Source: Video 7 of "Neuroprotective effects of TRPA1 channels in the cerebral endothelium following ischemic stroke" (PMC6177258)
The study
The authors image calcium in the endothelial cells of isolated mouse cerebral arteries, measure artery diameter, and induce strokes in mice, to test what TRPA1 does in these cells, including when oxygen is low.

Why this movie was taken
It is the untreated recording of a set of three from the same field of view; the others were taken with the TRPA1 activator 4-HNE and with a TRPA1 blocker. The artery, from a Tek:Gcamp6f mouse, was cut open and pinned flat with the endothelium facing up, in warm (37°C) saline with normal oxygen. Only endothelial cells express the calcium sensor GCaMP6f (greyscale, brighter when calcium rises). For this film, neither EGTA-AM (a calcium chelator) nor CPA (which empties the calcium stores) was added, so calcium release from stores is possible. Single panel, 60x objective. Methods give 30-55 frames per second, 1000 frames, 20-30 s; the printed clock runs 00:00 to 00:29, apparently seconds. No scale bar; the original field was 512 x 512 pixels at 0.27 µm, about 138 µm across.

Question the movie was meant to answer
Without any added activator, does calcium change in these endothelial cells, and if so where, how far does it spread and for how long?

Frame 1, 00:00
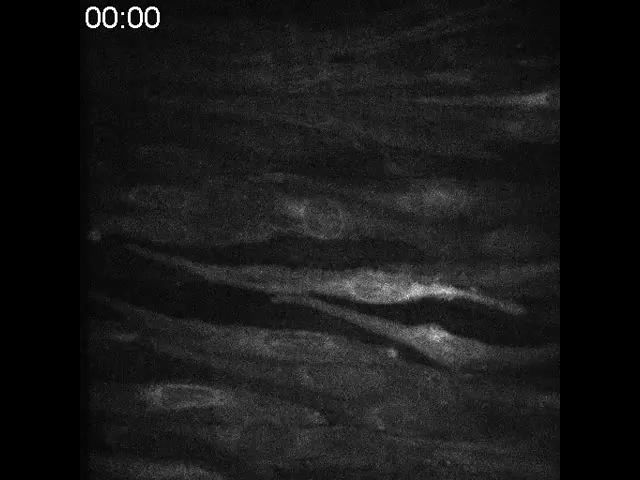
These are the endothelial cells lining a mouse cerebral artery, a sheet of thin cells that lie along the direction blood once flowed and here appear as long, tapering spindles running side by side. Their cytosolic calcium is kept low at rest. It can rise when membrane channels such as TRPA1 or TRPV4 let calcium in, or when IP3 receptors release it from the endoplasmic reticulum. In cerebral and other arteries, such rises open calcium-activated potassium channels; the resulting hyperpolarization passes to the smooth muscle and dilates the vessel. With no activator added and the stores intact, the film asks how much calcium activity the cells generate by themselves; flow is absent too, since the artery is cut open.

The sheet looks mostly quiet at this moment: GCaMP6f is dim in most cells, and several show an oval nucleus outlined by brighter cytoplasm, as expected for a sensor largely kept out of the nucleus. One spindle cell is brighter around its nucleus and along one tapering arm, and its neighbour has a small bright patch in its widest part. These could be calcium rises already under way, but higher sensor expression, thicker cytoplasm or better focus would look the same. Only a change over time can separate them.

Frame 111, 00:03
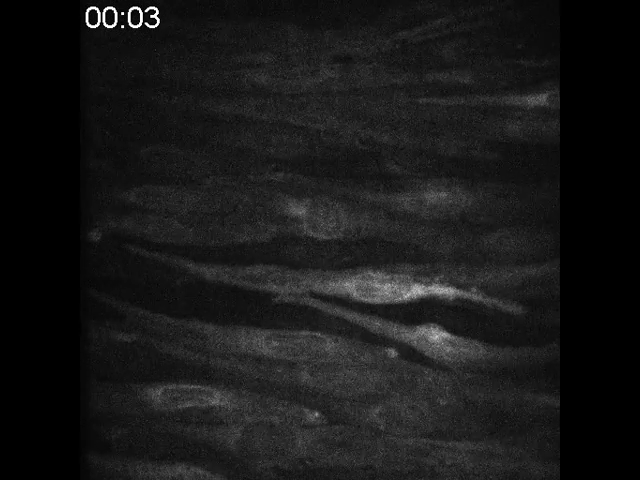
Several endothelial cells already show calcium rises of their own that stay local, while the rest of the sheet stays quiet. In the upper sheet a spot about 3 µm across flashes late in clock 00:00 and again, weaker, late in 00:01, and a short stretch of a thin cell lights up in between. Just after 00:02, a patch roughly 10 µm long more than doubles its brightness in a dim cell next to the one with the round nucleus. It is gone within about 0.7 s without filling the cell or crossing to a neighbour, so calcium entered the cytosol briefly at one site and was then buffered, pumped out or taken back into the stores. In the lower part of the sheet, a much smaller spot brightens weakly at about the same time and flickers again at 00:03.

Clustered IP3 receptors could produce such pulses, as could brief openings of TRPA1 or TRPV4, perhaps amplified by store release; with the stores intact, this film cannot separate them. The bodies of the bright spindle cell and its neighbour barely change, so their brightness is probably sensor level, thickness or steady calcium. Yet a strip about 2 µm wide along the side of the spindle's thin arm that faces the neighbour pulses briefly, first in 00:00, so this cell, or a dim one lying against it, is active too.

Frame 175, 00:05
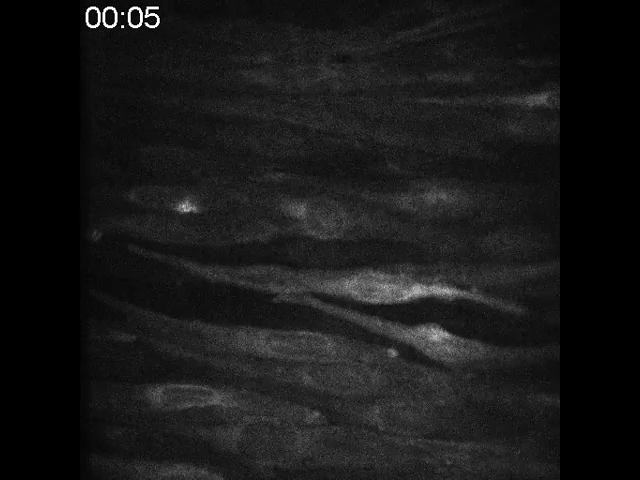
The endothelium keeps producing separate, brief calcium pulses, now with two strong ones at new sites. In a dim cell in the upper part of the sheet, a spot about 3 µm across erupts as the clock turns from 00:03 to 00:04, to more than three times its resting brightness. It halves in about 0.1 s while a haze about 10 µm across spreads to one side, and only faint traces remain about half a second later. At 00:05 an equally strong flare, about 5 µm long, erupts about 40 µm along the sheet from the round nucleus, going from undetectable to bright within about 0.2 s. So abrupt a rise in so small an area suggests that a cluster of channels opened together, while buffering, pumping and reuptake probably confine the calcium. The cytoplasm around the 00:05 flare stays dim so far; whether it will spread is not yet clear.

The flickering spot in the lower part of the sheet has dimmed again. Near 00:03 the neighbour's arm and the margin of the bright spindle's arm each pulse weakly, while both cell bodies hold steady. No wave links these sites, so they probably fire independently. The flare lies close to a faint, nucleus-like oval, where endoplasmic reticulum is usually plentiful, but location alone cannot separate store release from entry through TRPA1 or TRPV4.

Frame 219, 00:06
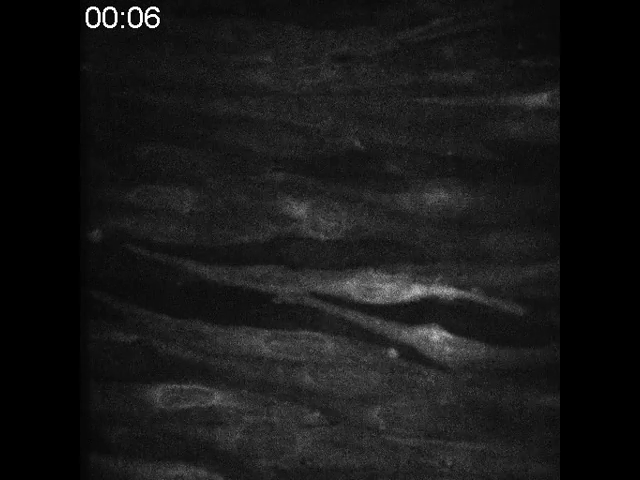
The endothelium clears the strong flare within about half a second and then fires another brief pulse in a different place, so these calcium signals remain local. The flare reaches its peak in about 0.2 s and falls by half in about as long again; as it dims, its bright part at the end of the nucleus-like oval widens from about 4 to 6 µm, and it is then gone. That answers the earlier question: it spreads a few micrometres but never fills the cell or reaches a neighbour. Widening while dimming fits calcium, and calcium-bound GCaMP6f, diffusing from a source that has already shut down, rather than a wave renewed by further release. The same site gives a much weaker pulse about a second later, so it recovers quickly.

As the flare disappears, a spot about 2 µm across lights up in the upper part of the sheet, some 50 µm away, and over about 0.2 s the signal extends 6-7 µm along the cell before it mostly fades. This is about 17 µm from the 00:04 site, so it is a different one. With no visible signal between it and the flare, the two probably fired independently. The bright spindle cells stay steady.

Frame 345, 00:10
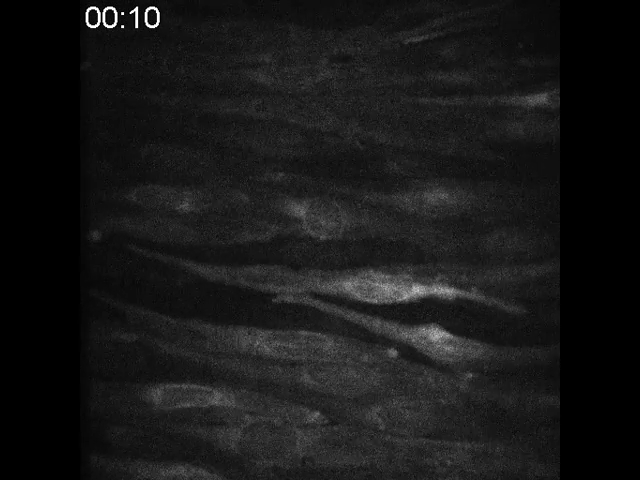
The endothelium now reuses calcium sites that fired earlier. Near clock 00:08 the small upper site that flashed at 00:06 fires again, with signal reaching about 9 µm along the cell, and by about 0.6 s later it has mostly faded. The end of the nucleus-like oval, where the strong flare arose at 00:05, lights up weakly late in 00:08 and again at 00:10; a second spot, about 17 µm farther along what looks like the same cell, also pulses at 00:09 and 00:10. Return to the same spot after seconds suggests a fixed channel cluster that recovers between firings. IP3 receptor clusters on the endoplasmic reticulum would do this, but so would TRPA1; in cerebral arteries both are enriched where endothelial cells project through the elastic layer to contact smooth muscle (PMC8151290).

New sites also join in. A small spot near the broad end of the bright spindle's neighbour, in a dimmer cell, fires at 00:09, goes dark and fires again at 00:10, while a short stretch of a thin, elongated cell process lights up in the upper sheet. The bright pair is not silent: the margin of the spindle's arm pulses late in 00:06, and the neighbour's arm pulses at 00:10, about 0.1 s in each case at full strength. Both cell bodies remain steady, and no signal crosses between sites.

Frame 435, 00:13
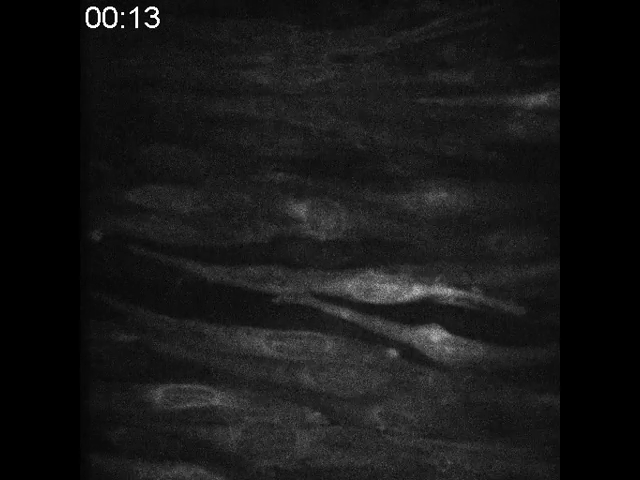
The endothelium adds a larger local calcium rise, calms, and then lights its two bright cells together. Within clock 00:10, the broad end of a tapering cell in the upper sheet flares over roughly 9 by 5 µm. The rise takes only about 0.1-0.2 s and the decay is slower: the flare is still partly bright about 0.5 s later and back near its starting level by late 00:11. The thin arm of the same cell hardly brightens, so removal of calcium again seems to outpace its spread.

About 50 µm away, the upper site of 00:06 and 00:08 fires again, peaking about 0.7 s after the flare, with no visible signal between them. The end of the nucleus-like oval dims, brightens again near the end of 00:11, then fades over about a second. Such irregular, unsynchronized repeats support clusters that recover on their own schedules, but do not identify the channel.

By 00:13 these sites are quiet, but a spot in the arm of the bright spindle's neighbour is brightening, and at the same moment a strip about 11 µm long lights along the spindle's own arm, on the side facing the neighbour. The two are some 30 µm apart with no signal between them, so chance is the simplest explanation for their timing.

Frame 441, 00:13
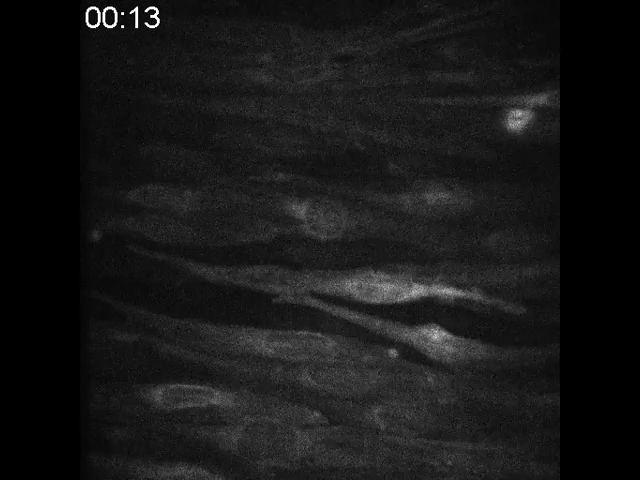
The endothelium is now firing one of its strongest local calcium pulses so far, caught while it is still growing. In a dim cell right beside the tapering cell that flared at 00:10, a bright point about 3 µm across appears near the border between the two, with faint haze reaching away from it. Over roughly the next 0.1 s the signal brightens and widens to about 8 µm, mostly away from the tapering cell, which does not brighten. The cell boundary probably keeps this rise on one side.

The 00:05 flare dimmed as it widened; this one gains brightness as it widens, so calcium is probably still entering the cytosol. The spread of a few micrometres in that time fits diffusion from open channels, but recruitment of nearby IP3 receptors by the calcium itself would look similar. Whether it fills the cell cannot be told yet.

The rise in the arm of the bright spindle's neighbour proves to be a real pulse: it reaches about 75% above rest, about 6 µm long, and is already fading, together with the strip along the spindle's arm.

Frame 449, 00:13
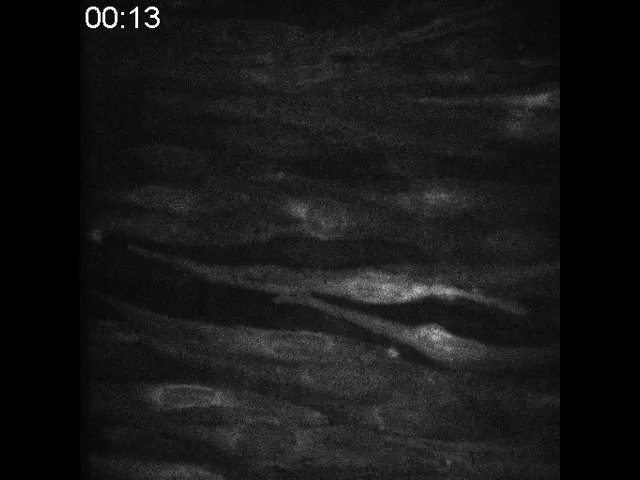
The endothelial cell ends its strong pulse almost as abruptly as it began. Beside the tapering cell, the flare loses much of its brightness in about 0.1 s, and after another 0.1 s only a faint haze 8-9 µm across remains. The signal never fills the cell, and the tapering cell next to it does not brighten, which answers the earlier question and fits a rise kept on one side of the border. The channels have probably closed, leaving diffusion, buffering, pumping and reuptake to clear the calcium. In solution at 37°C, GCaMP6f itself needs about 0.06 s to lose half its signal once calcium is removed (PMC5138832), so the real fall may be faster still. The 00:10 flare lasted longer, perhaps because its channels stayed open longer or its calcium cleared more slowly.

The two pulses in the bright spindle's arm and its neighbour's arm are over as well. The round spot beside the neighbour has kept the same brightness since the first frame, so it is a fixed structure or steady calcium, not the nearby site that pulsed at 00:09 and 00:10. No new site clearly fires.

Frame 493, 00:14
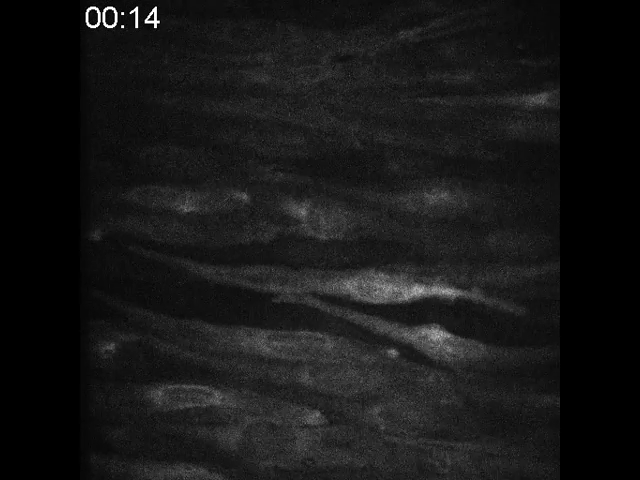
The endothelium steps up from single pulses to several at once, and one cell now seems to fire along much of its length. Within the last 0.2 s, the nucleus-like oval's recurring site, source of the 00:05 flare, brightens along with the second spot about 17 µm farther along what looks like the same cell. The two become bright within about 0.06 s of each other, after a faint glow along the cell, and haze joins them into a signal about 22 µm long, the longest so far. A shared IP3 rise, or calcium from one cluster triggering the other, could link them; both have also fired at different times, so chance cannot be ruled out.

Elsewhere, a dim cell in the lower sheet fires a strong pulse about 5 µm across late in 00:13, clears it within about 0.4 s and fires again about 1.1 s after the first, so its channels can recover that quickly. The cell of the strong 00:13 flare fires a small spot about 9 µm from the flare. In the upper sheet the 00:06 site fires again, a thin process flares to about two and a half times its resting brightness, and the patch seen at 00:02 beside the round nucleus returns weakly. Their different times and places fit clusters acting independently, and no signal visibly crosses between cells.

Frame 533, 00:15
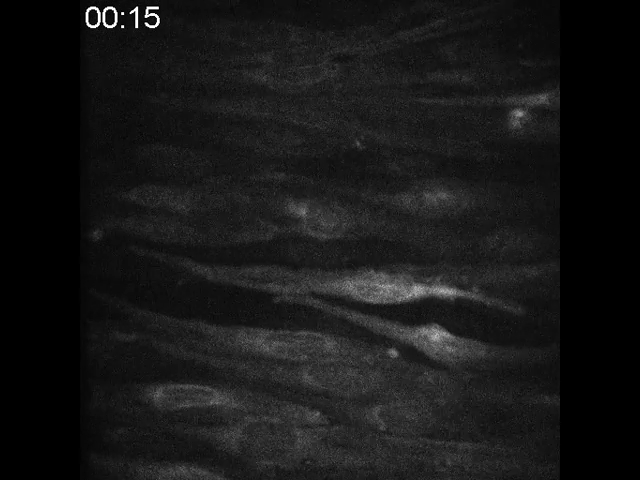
The endothelium falls almost silent for about a second, then two separate sites fire together. The paired spots in the nucleus-like oval's cell fade over about 0.4 s, the bright points first and the even haze between them last, as diffusion would leave it. The repeat pulse in the lower sheet clears about as fast, so nothing grew into a cell-wide rise. Their shared ending fits a common trigger, but any pair of pulses this short would look much the same.

The dim cell beside the tapering cell then flares again over about 6 µm, from nothing visible to bright in under 0.2 s. It starts at the same point as the 00:13 flare, so this channel cluster, and any store feeding it, recovers within about 2.8 s and nearly to full strength. The tapering cell again does not brighten.

About 50 µm away, the upper site of 00:06, 00:08 and 00:14 lights up weakly. It also fired soon after the tapering cell's flare at 00:10, but with no signal visible between them, chance remains the simplest explanation.

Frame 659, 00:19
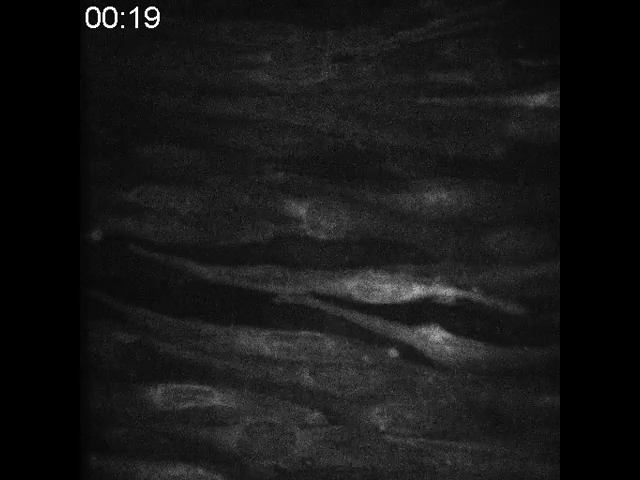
The endothelium clears the paired pulses and keeps firing small, scattered ones, so it does not fall silent between stronger flares. In the dim cell beside the tapering cell, the flare is gone within about 0.6 s, while the weaker upper site fires twice in quick succession before it fades. Their different endings support independent sites.

Over the next three seconds, sites seen before fire again one by one. The thin cell of 00:01 lights up near the end of 00:16, the lower-sheet site of 00:13 fires at 00:17, and the upper site fires strongly at 00:18. Later in 00:18 the far tip of the neighbour's arm pulses, and the broad end of the tapering cell flares, about half as strongly as at 00:10. During 00:19 several weak rises, mostly 4-5 µm across, appear within about half a second in different cells of the lower sheet. Such bunching is expected now and then if many clusters open at random, though a shared cause is not excluded. Each pulse ends within about half a second and leaves no visible build-up, so cells clear the calcium between firings, and the sites are not exhausted.

At 00:19 the margin of the bright spindle's arm is brightening again, at the place that pulsed before.

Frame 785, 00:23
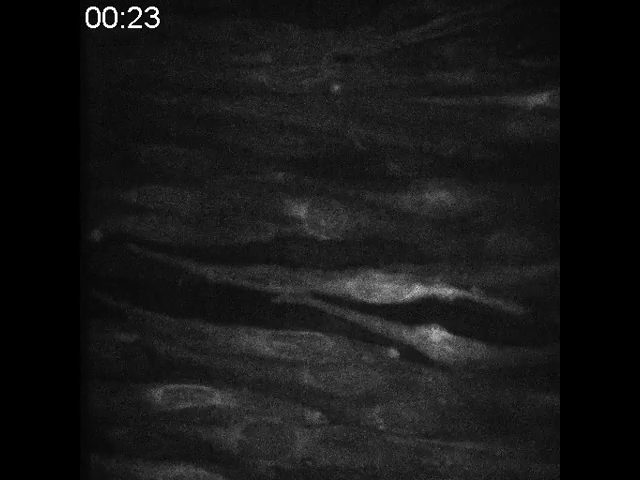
The endothelium keeps firing local calcium pulses, several from sites that had been silent for many seconds. The margin of the bright spindle's arm completes a pulse of about 0.35 s, its first since 00:13. Early in clock 00:21 the upper-sheet site of the strong 00:04 pulse fires again, about 3 µm across, after some 17 s of rest, and then once more at 00:23. Return to one place after so long a gap, and then after 2.5 s, points to a fixed channel cluster that opens at irregular times. About 17 µm from it, the 00:06 site fires separately at 00:22.

A dim cell about 50 µm away in the upper sheet now becomes active for the first time. Its patch starts as a spot about 0.1 s after the first 00:21 pulse, spreads to roughly 10 µm and clears within half a second, then repeats late in 00:22 with no partner. That second, solitary firing makes a link between the two sites unlikely. A new spot in the lower sheet also fires at 00:21, about 3 µm across, and the neighbour's arm pulses at 00:22. No cell brightens as a whole, and no signal visibly crosses between cells.

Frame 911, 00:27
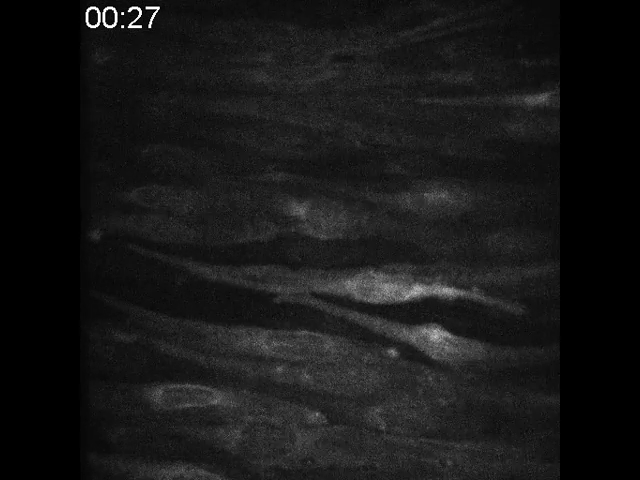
The endothelium goes on firing local calcium pulses over about four seconds, mostly from sites already seen. The 00:04 site that fired at 00:23 is dark again within about 0.2 s. At 00:24 the 00:06 site fires one of its strongest pulses, more than doubling its brightness, and late in 00:24 the dim upper-sheet cell that fired at 00:21 and 00:22 lights up again over about 10 µm, clearing within half a second. Its third comparable pulse at intervals of about 1.7 s, followed by weaker ones at 00:25 and 00:26, suggests a cluster in a bout of repeated firing, perhaps refilled and reset between openings. The lower-sheet spot that flickered at 00:02 now gives a clear pulse at 00:25, about 70% above rest and 3 µm across.

At 00:26 the margin of the bright spindle's arm and the 00:06 site each pulse once more, and a stretch about 9 µm long of a thin process in the lower sheet brightens and fades. By 00:27 a few faint points stand out in the upper and lower sheet; they come and go within about 0.2-0.4 s, so they are probably weak pulses too. No rise spreads across the sheet, as expected if unstimulated clusters open briefly and independently.

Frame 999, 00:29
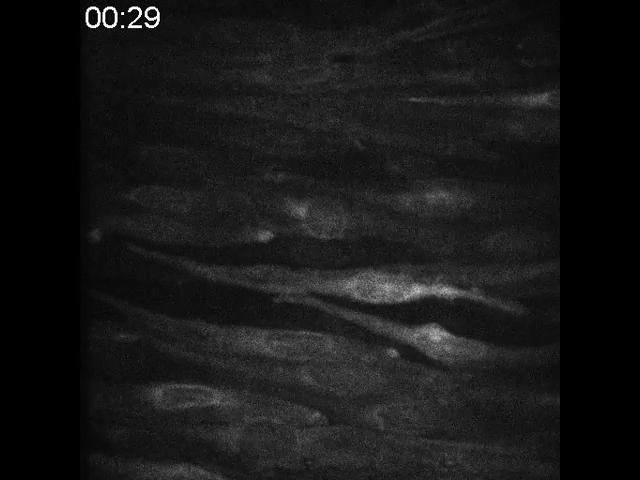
The endothelium ends the recording in a busy spell of local calcium pulses, without any activator. At 00:27 the 00:06 site, the dim upper-sheet cell of 00:21 and the spot near the neighbour's broad end all fire within about half a second, and at 00:28 the margin of the spindle's arm follows. Late in 00:28 the 00:04 site fires twice, about 0.3 s apart, with a spot about 3 µm across at the edge of a haze that widens to 10-15 µm, as if calcium were diffusing from a small cluster opening again. A separate patch appears some 45 µm away during the second pulse. Both have mostly faded about 0.3 s later, with no visible link between them. Just before the end a glow about 8 µm long appears between the two bright cells, and in the last frame a spot about 5-7 µm long flares at the margin of a dim cell near the round nucleus; its fate is not recorded.

The faint points of 00:27 have gone, as brief pulses would. Across the film, resting cells produced scattered, mostly subsecond pulses, many from recurring sites, with none seen crossing between cells; whether TRPA1 or stores supplied the calcium cannot be told from this recording.

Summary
Endothelial cells keep cytosolic calcium low and let it rise briefly when membrane channels open or stores release it. In arteries, such rises can activate potassium channels and relax the neighbouring smooth muscle. Here the unstimulated sheet stayed mostly dim but fired local GCaMP6f pulses throughout, about four per second over the field, from the first second on. Strong flares at 00:04 and 00:05 dimmed as their haze spread, as expected of calcium diffusing after its source shut. A broader one at 00:10 decayed over about a second. At 00:13 a pulse grew to 8-9 µm and collapsed within about 0.2 s, and at 00:16 the same site fired again. Firing varied from one to ten pulses per second but never stopped; it was busy at 00:10, 00:13, 00:19 and in the last three seconds. Many sites fired repeatedly, probably fixed channel clusters. Buffering, pumping and reuptake probably kept the pulses small. One round bright spot beside the bright spindle's neighbour stayed constant throughout and is not a pulse.

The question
Yes: without an added activator, calcium rises in scattered endothelial cells. About 125 pulses were counted, some 90 of them clear. At half height most are about 3-9 µm long and last about 0.1-0.4 s; from first to last trace they take about 0.1-1 s. The widest haze, at 00:14, covers about 22 µm of one cell. None visibly fills a cell or crosses to a neighbour. The clearest are at 00:04, 00:05, 00:10, 00:13 and 00:16.

The movie answers clearly that pulses occur, stay local and are brief, although every second frame was examined, so events under about 0.06 s could be missed. It cannot say whether TRPA1, other channels or stores supply the calcium. Counted the same way, the 4-HNE film of this field has about five times as many pulses (615), so the cells can respond to a TRPA1 activator. The film posted as the blocker recording (Video 9) shows the same pulses at the same clock times as this one, so it appears to be the same recording and gives no independent test.

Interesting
1. Two upper sites about 17 µm apart fire on their own schedules. One fires at 00:04, 00:21, 00:23 and 00:28-00:29; the other about ten times between 00:05 and 00:29. They may be fixed clusters, perhaps at contacts with smooth muscle. Recurrence is fairly certain, the location is not. Staining the same field for TRPA1, IP3 receptors and holes in the elastic layer would test it.

2. At 00:14 two spots about 17 µm apart, apparently in one cell, lit together with haze between them. They had fired near each other in time once before, at 00:10, but comparison with shuffled times does not exclude chance (p about 0.1). A shared IP3 rise could link them; confidence is low. Longer, full-rate recordings, repeated with IP3 receptors blocked, would test it.

3. The bodies of the two bright cells stayed steady, yet a strip along the spindle's arm pulsed about nine times and the neighbour's arm four times. From 00:06 to 00:26 the strip fired four times, 6-7 s apart, too few to call a rhythm. Calcium may rise more easily in thin arms, where the volume is small, or high GCaMP6f may hide rises in the bodies; the strip could also belong to a dim cell lying against the arm. Sparse labelling and ratiometric calcium imaging would separate these.

